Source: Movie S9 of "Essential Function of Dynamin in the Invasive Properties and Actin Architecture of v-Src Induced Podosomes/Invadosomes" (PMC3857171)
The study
The authors ask what the large GTPase dynamin does at invadosomes, actin-based adhesion structures that degrade extracellular matrix. They use mouse embryonic fibroblasts expressing v-Src, which induces invadosomes, single or grouped into rings (rosettes), and compare cells with and without dynamin.

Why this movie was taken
It is part of the basic description of dynamin in living invadosome rings, before dynamin is removed. The cells are probably v-Src fibroblasts lacking dynamin 1 but keeping endogenous dynamin 2 (as in the related figure; the caption does not say). They express GFP-paxillin, an adhesion protein, and dynamin 2 fused to the red protein pTRFP. Three panels, unlabelled; from the colours of the merge, left is GFP-paxillin (grey), middle is dyn2-pTRFP (grey), right is the merge (paxillin green, dynamin red). Widefield fluorescence at 37°C. The caption gives 0.033 Hz, about 30 s between images; 144 frames would be about 72 min if every image is kept. No clock or scale bar is visible.

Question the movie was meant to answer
Where are dynamin 2 and paxillin relative to each other and to the ring, and how does this change over time?

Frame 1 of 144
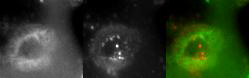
V-Src keeps tyrosine kinase signalling permanently on in this fibroblast, and the cell has organised its ventral surface into an invadosome rosette, a ring of actin-rich, matrix-degrading adhesions. In other work, Arp2/3-driven actin polymerisation builds the invadosome cores, paxillin and other adhesion proteins link them to integrins, and rings expand by assembling invadosomes outside while dismantling them inside, a turnover that depends on paxillin phosphorylation. Dynamin 2 can bind membrane and actin regulators such as cortactin, so it could act in the actin structure, cut endocytic vesicles from the membrane, or both. Actin is unlabelled here, so the two markers must report the ring indirectly.

The rosette is already assembled: GFP-paxillin forms a broad, slightly fibrous band around a depleted centre, above a diffuse cytosolic pool. Dynamin 2 occupies two populations. A faint, diffuse halo broadly overlaps the paxillin band, while compact puncta concentrate along its inner margin, with at least one bright spot inside the ring. Those puncta are probably endocytic sites or vesicles, perhaps retrieving membrane or adhesion receptors where the ring is being dismantled, but a single image cannot separate these from small actin-associated assemblies. The coming frames can test whether the puncta follow the inner edge as the ring moves.

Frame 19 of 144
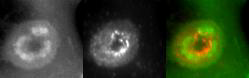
The rosette first opens and then closes inward, and dynamin 2 follows its inner edge in both directions. Over roughly five minutes the depleted centre widens by about half while the outer boundary hardly moves, as if invadosomes were being dismantled inside without matching assembly outside. Dynamin 2 puncta line only part of the margin during this time and join into a complete beaded belt just inside the paxillin band as the opening reaches its maximum. Over the next four minutes or so the centre shrinks to about half that size, the outer boundary draws in, and the belt buckles into short, bright segments. Paxillin meanwhile condenses into thicker patches, one nearly separated, so adhesion is being reorganised unevenly around the ring. Diffuse dynamin 2 also reaches beyond the brightest paxillin, placing paxillin largely between the two dynamin pools.

Because the belt is completed at the turning point and persists during closure, it is not simply a sign of outward expansion with inner dismantling, as I suggested. The central spot lasted about six minutes, too long for a typical single endocytic pit. Dynamin 2 may be held by actin or curved membrane at this edge, and contraction or inward assembly could drive the closure; neither is labelled.

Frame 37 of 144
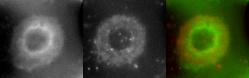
The old rosette collapses and a new one grows from its remains. Within about 1.5 minutes the centre closes and the dynamin 2 belt gathers into a dense cluster on one side, although image movement blurs the exact moment of closure. Over the next 1.5 minutes that cluster largely disperses, leaving a few puncta, while a small paxillin ring opens on the opposite side. This ring stays small for about four minutes and then more than doubles its opening in the last two, as if a lag in assembly had ended, and becomes a round rosette. A paxillin lobe lingers where the old one collapsed.

The new ring is organised differently: paxillin is sharpest at the inner rim, and diffuse dynamin 2 spreads as a broad band reaching farther out, probably tracking the actin-rich zone. Only scattered puncta mark the inner margin or lie inside it. A continuous dynamin 2 belt is therefore not needed for expansion; it may mark an ageing, closing ring, as its completion just before the collapse would fit. Dynamin 2 might help dismantle actin or retrieve membrane there, but this timing is only correlative. The dynamin 2 background rises along with the diffuse band, so the band's brightening is not evidence of recruitment; its growing extent is.

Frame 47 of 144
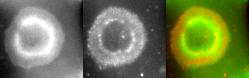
The new rosette keeps expanding and rebuilds a dynamin 2 belt while it grows, so I was wrong to suggest that the belt marks only an ageing, closing ring. Over about five minutes the opening grows by roughly 40% and the outer boundary widens with it, so the band keeps a similar width, as expected if assembly outside roughly balances removal inside. Growth is lopsided: two adjoining sides advance while the opposite ones barely move.

Dynamin 2 gathers first along those slower sides, forming short segments within about a minute, then a smooth arc that breaks into beads. Similar segments line most of the inner margin by the end. Local recruitment to actin or curved membrane is likelier than simple passive sweeping by a moving edge, though neither is labelled.

Paxillin stays highest along the inner part of the band, and diffuse dynamin 2 again extends beyond it to the outer boundary, restoring the layered arrangement. The paxillin ring also looks brighter and thicker, but its background rises by more than half and the ring nearly saturates, so this need not mean stronger adhesion. The sudden final dynamin 2 brightening likewise lifts the background.

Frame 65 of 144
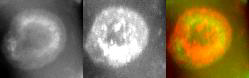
Dynamin 2 separates from the rosette's inner edge and invades its centre, first while the ring is still expanding and then as the paxillin ring breaks open on one flank. For about five minutes the opening keeps widening, by roughly 60%, and the outer boundary advances slightly. Already within the first three minutes the inner belt gives way to many puncta on one side of the interior. Over the next four to five minutes they coarsen, spread and merge into a dense central mass, although the paxillin ring still surrounds a wide opening. My earlier statement that dynamin 2 follows the inner edge therefore holds only for part of the cycle.

Expansion then reverses on one flank: the paxillin ring thins and opens there, the outer dynamin 2 boundary retracts, diffuse dynamin 2 is lost and only a small paxillin remnant stays outside. Dynamin 2 entry thus precedes the break by about three minutes. In the last 1.5 minutes the central mass partly clears and a dense dynamin 2 crescent forms where paxillin is weak. This is probably redistribution or fresh recruitment during remodelling, perhaps on new actin or on membrane being internalised. Paxillin also dims overall, but neither bleaching nor exposure explains such local changes.

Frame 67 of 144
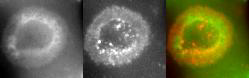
The rosette largely repairs its broken sector within about a minute instead of collapsing. Diffuse dynamin 2 begins refilling the depleted flank within 30 seconds and is nearly back by a minute, bringing the old paxillin remnant back within the band. Paxillin strengthens along the inner edge where the dynamin 2 crescent lay, mostly in the second half of that minute, making the ring more nearly continuous around a wide, clear centre, though a gap remains beside the remnant. The two recoveries overlap, so the dynamin-rich zone, probably new actin, may form slightly before paxillin-containing adhesions are reinforced, but one repair sampled every 30 seconds cannot establish a sequence.

The dense crescent resolves into a beaded inner arc over a diffuse band, while a cluster and several puncta persist inside the ring. Dynamin 2 therefore disperses or exchanges quickly from the crescent but stays longer at these interior sites, perhaps on membrane or residual actin. The dynamin 2 background also falls in the last step, so exposure or display scaling probably exaggerates the fading, but the crescent fades more than the rest of the ring.

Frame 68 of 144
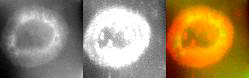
The rosette itself changes little in these 30 seconds. Paxillin forms a nearly closed ring around a centre that is only slightly larger, with the repaired flank now better defined, so adhesion is holding and the repair is continuing.

Dynamin 2 appears to flood the ring, but its background rises by the same factor and the band saturates. A change in exposure or display scaling is therefore much likelier than mass recruitment, although some real recruitment cannot be excluded. Saturation now hides the inner arc and any gradient across the band.

What remains readable is that dynamin 2 still extends to the rosette's outer boundary, beyond the brightest paxillin. The recently repaired flank is dimmer than the opposite side, but it was already the dimmest side before the break, so this is no evidence of incomplete repair. Two interior spots also persist near their previous positions, supporting the idea that these assemblies outlast the crescent; image movement stretches them. The apparent filling of the rest of the centre is probably amplified haze and puncta.

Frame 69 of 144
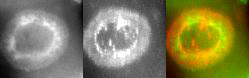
The rosette keeps its layered organisation over these 30 seconds while its opening widens slightly further. The dynamin 2 background falls back along with the ring signal, as expected if the previous flood came from exposure or display scaling rather than mass recruitment. With saturation gone, dynamin 2 again lines much of the inner margin as a belt, while its diffuse pool reaches the outer boundary. Paxillin is strongest between the two, as in the earlier expanding ring.

The belt is uneven: a dense dynamin 2 cluster bulges from one side into the centre, with puncta nearby, and a separate spot persists inside the ring. The spot looks elongated only because the image moved during exposure, so its shape does not suggest a tubule. Paxillin does not fill these interior sites, so they are probably not ordinary paxillin-rich adhesions; membrane or leftover actin remains possible.

Diffuse dynamin 2 surrounds the whole ring, weaker on the repaired flank as it was before the break. Paxillin patches look smoother and more joined, which probably reflects consolidation, since the paxillin image is no less sharp.

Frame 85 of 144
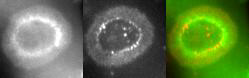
The rosette goes through a second round of dynamin 2 invasion and recovery without collapsing. Over about 2.5 minutes dynamin 2 puncta spread from one side of the inner belt into the centre, while the opposite flank draws in, loses diffuse dynamin 2 and leaves paxillin stranded outside. By four minutes dynamin 2 forms a dense central mass, and paxillin is thinned and broken on that flank. Diffuse dynamin 2 then spreads back over the flank within about a minute. A new paxillin rim forms there nearer the centre, so the opening is briefly only about half its former size, and then moves outward. By eight minutes the ring has regained its size, with a smooth paxillin band, a thin beaded dynamin 2 belt just inside it and few interior puncta.

This repeat, roughly seven minutes after the first, suggests recurrent inward remodelling followed by outward re-expansion, probably driven by actin. It also supports my tentative order more clearly: diffuse dynamin 2 on the flank is back about two minutes before paxillin contrast there has recovered. The interior puncta mostly clear, so they are less persistent than I implied. Display scaling exaggerates the intensity swings, but not these changes of pattern.

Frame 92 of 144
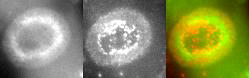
The rosette begins a third round of dynamin 2 invasion, this time from several sides and with its outer dynamin zone intact. Within about a minute the inner belt thickens along one stretch. A minute later that stretch has loosened into beads and puncta displaced inward, and over the next 1.5 minutes the opposite side fills with puncta too. Dynamin 2 background rises in the last step, so display scaling probably inflates the final burst, but the spread had already begun.

Paxillin still surrounds a wide opening of nearly the same size, though the band looks softer and patchier. Dynamin 2 can therefore enter the centre before the paxillin ring breaks or a flank retracts, so invasion is not simply a result of ring breakage. New actin or membrane remodelling at the inner edge could recruit it; 30-second sampling cannot separate movement from fresh assembly.

One interior spot lasts the whole 3.5 minutes while others come and go, suggesting interior assemblies with mixed lifetimes.

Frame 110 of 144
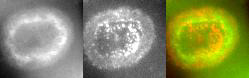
The third dynamin 2 invasion fades around part of the rim but smoulders on one flank, then flares again from there and shifts, while the rosette grows. Dynamin 2 clears from one side of the inner edge within about three minutes, yet the flank that filled last stays occupied for more than seven minutes, along with a weaker stretch opposite. A fine line rebuilds along part of the margin. By six to 7.5 minutes clusters again project into the centre, spreading from the persistent flank to its neighbour. By nine minutes that flank has thinned and the richest zone lies across the ring as a thick, granular crescent, near where the third invasion first thickened. Display scaling and image movement inflate the burst at six minutes, but not this relocation.

Paxillin stays in a nearly complete ring whose opening widens by about a fifth, and it remains mostly between the inner puncta and the diffuse outer dynamin 2. Invasion is therefore not enough to break the ring, retract a flank or stop growth, weakening the link to inward remodelling I proposed. Dynamin 2 probably reflects local, recurrent actin or membrane activity at the inner edge. Sampling cannot show whether the crescent travelled or formed afresh.

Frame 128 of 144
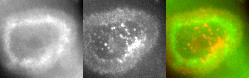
Dynamin 2's densest zone shifts around the rosette's inner edge and returns near its starting flank while the ring stays closed and grows by about a fifth. By three minutes the original crescent has broken into puncta and segments. Dynamin 2 then builds a thick mass along an adjoining side at 4.5 minutes, which tightens into a smooth arc at six, fragments, and leaves only scattered puncta by nine. A dense patch meanwhile re-forms near the first flank, so neighbouring sectors are active partly out of step. Display scaling inflates two bursts, but not these relocations.

Paxillin is softer and slightly inward beside the thick mass, narrowing the opening for a few minutes, then sharpens and moves back out as the mass clears. This revives, locally, the link to inward remodelling that I had weakened, although defocus may contribute to the softening. Passing waves of actin assembly or membrane remodelling could recruit dynamin 2, but sampling cannot separate a travelling wave from independent bursts.

One interior spot persists for about 4.5 minutes while the arc beside it disappears, so the two probably turn over differently.

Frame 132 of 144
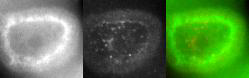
The rosette ends this burst of dynamin 2 activity without losing its ring. The dense patch loosens into beads within 30 seconds, shrinks to a thin beaded line along the inner margin by one minute, and is nearly gone by 1.5 minutes. Its inward-projecting part goes first, and the line at the paxillin edge goes last. Dynamin 2 background also falls, so display scaling exaggerates the dimming, but the patch vanishes while the diffuse outer band remains on that flank.

Paxillin becomes smoother and more continuous there, and the opening widens slightly toward that flank. This again pairs dynamin 2 clearance with a firmer adhesion edge, as if local inward remodelling had relaxed, although focus or scaling may help.

Elsewhere, a fine dynamin 2 line appears along another stretch of the margin, and interior puncta persist, one probably for about 1.5 minutes. Dynamin 2 is therefore released sector by sector, probably as local actin or curved membrane is dismantled.

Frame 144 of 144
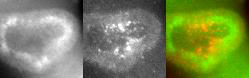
The rosette starts another round of dynamin 2 activity, and this time its opening changes from an oval to a triangle and narrows by about a quarter across most of its width. Puncta spread across the centre within a minute, then concentrate toward one side by three to four minutes. They thin to beaded lines along two adjoining inner edges at five minutes. By six minutes, dense masses occupy one of those edges and the opposite rim. Display scaling inflates the final burst, but not the clustering.

Paxillin loosens on one flank soon after the puncta spread, is almost lost there from about 1.5 to three minutes, then re-forms closer to the centre. The neighbouring flank also straightens inward beside the dynamin 2 masses, while the end with little dynamin 2 barely moves. At the opposite rim, paxillin thins beside the new cluster, although defocus may add to this.

This strengthens the local link between dynamin 2 bursts and inward remodelling, probably through actin or membrane turnover, but does not show cause. Across the movie, diffuse dynamin 2 reaches beyond paxillin, while a changeable pool gathers inside it.

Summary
In this v-Src fibroblast, an invadosome rosette remains dynamic by reorganising adhesion and probably actin, which is unlabelled. GFP-paxillin marks the adhesion band. Dynamin 2 forms a diffuse pool reaching the outer boundary and a changeable pool of puncta and belts at or inside the inner edge.

The first rosette opened for about five minutes, then closed by about 10–11 minutes, while dynamin 2 completed a belt and gathered into a cluster. A new ring opened beside its remains at about 12 minutes, stayed small until about 16, then widened until about 28, rebuilding its layers. Dynamin 2 began invading its centre at about 25 minutes, while it still expanded; at about 29–32 minutes one flank lost paxillin and diffuse dynamin 2, and most of it recovered within about a minute. In a second round, at about 34–42 minutes, the opening halved and then regained its size. Later bursts moved among sectors of the inner edge, usually without breaking the ring, which kept growing; the area it enclosed rose more than threefold between 18 and 65 minutes. By 71.5 minutes, one flank had loosened and re-formed inward, leaving a triangular opening beside dense dynamin 2. The rosette therefore survived, and outgrew, repeated local remodelling.

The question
The movie answers this partly: clearly for relative position, less so for mechanism. Dynamin 2 and paxillin overlap in the ring, but paxillin is strongest in a band between two dynamin 2 pools. Diffuse dynamin 2 reaches the outer boundary beyond the brightest paxillin, and puncta or belts line the inner margin (frames 47 and 69). The outer pool is the steadier, though it disappears from retracting flanks. The inner pool assembles, enters the centre, disperses and relocates within minutes (frames 65, 85, 110, 128 and 144). Only this one cell is shown, without an actin or membrane marker, and exposure or scaling jumps (frame 68) prevent reliable intensity measurements. In the study's companion movies, diffuse dynamin 2 spans the GFP-actin or GFP-cortactin ring, while bright dynamin 2 bodies lie mostly inside it, where those markers are low. The diffuse pool therefore probably follows the actin ring, and the inner pool is less likely to mark invadosome cores.

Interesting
First, inner dynamin 2 bursts recur out of step around the ring (frames 92–144), and one flank can stay active for more than seven minutes while another clears. They could reflect travelling actin waves or independent membrane-remodelling events. I am fairly sure of the relocation, but not of travel. TIRF imaging every 1–2 seconds with Lifeact and clathrin markers would separate these.

Second, on a damaged flank, diffuse dynamin 2 recovered about two minutes before paxillin in the second round (by frame 79 against about 83). In the first, the two recoveries overlapped within a minute (frames 65–67). Actin may rebuild before adhesions mature. My confidence is low to moderate, with two cases. Three-colour imaging with actin, timing many repairs, and acute dynamin or Arp2/3 inhibition would test the order and dependence.

Third, dense inner dynamin 2 often accompanies local inward shifts or softening of paxillin (frames 58–65, 74–78 and 117–144), yet some bursts leave the ring intact and growing (frame 110). Dynamin 2 might promote adhesion turnover or respond to it. In osteoclasts, dynamin knockdown or a GTPase-inactive mutant makes podosomes more stable (PMC3409539), which would fit a turnover role. My confidence in the link is moderate, and in cause low. Edge tracking with cross-correlation, then local dynamin inactivation, would test it.

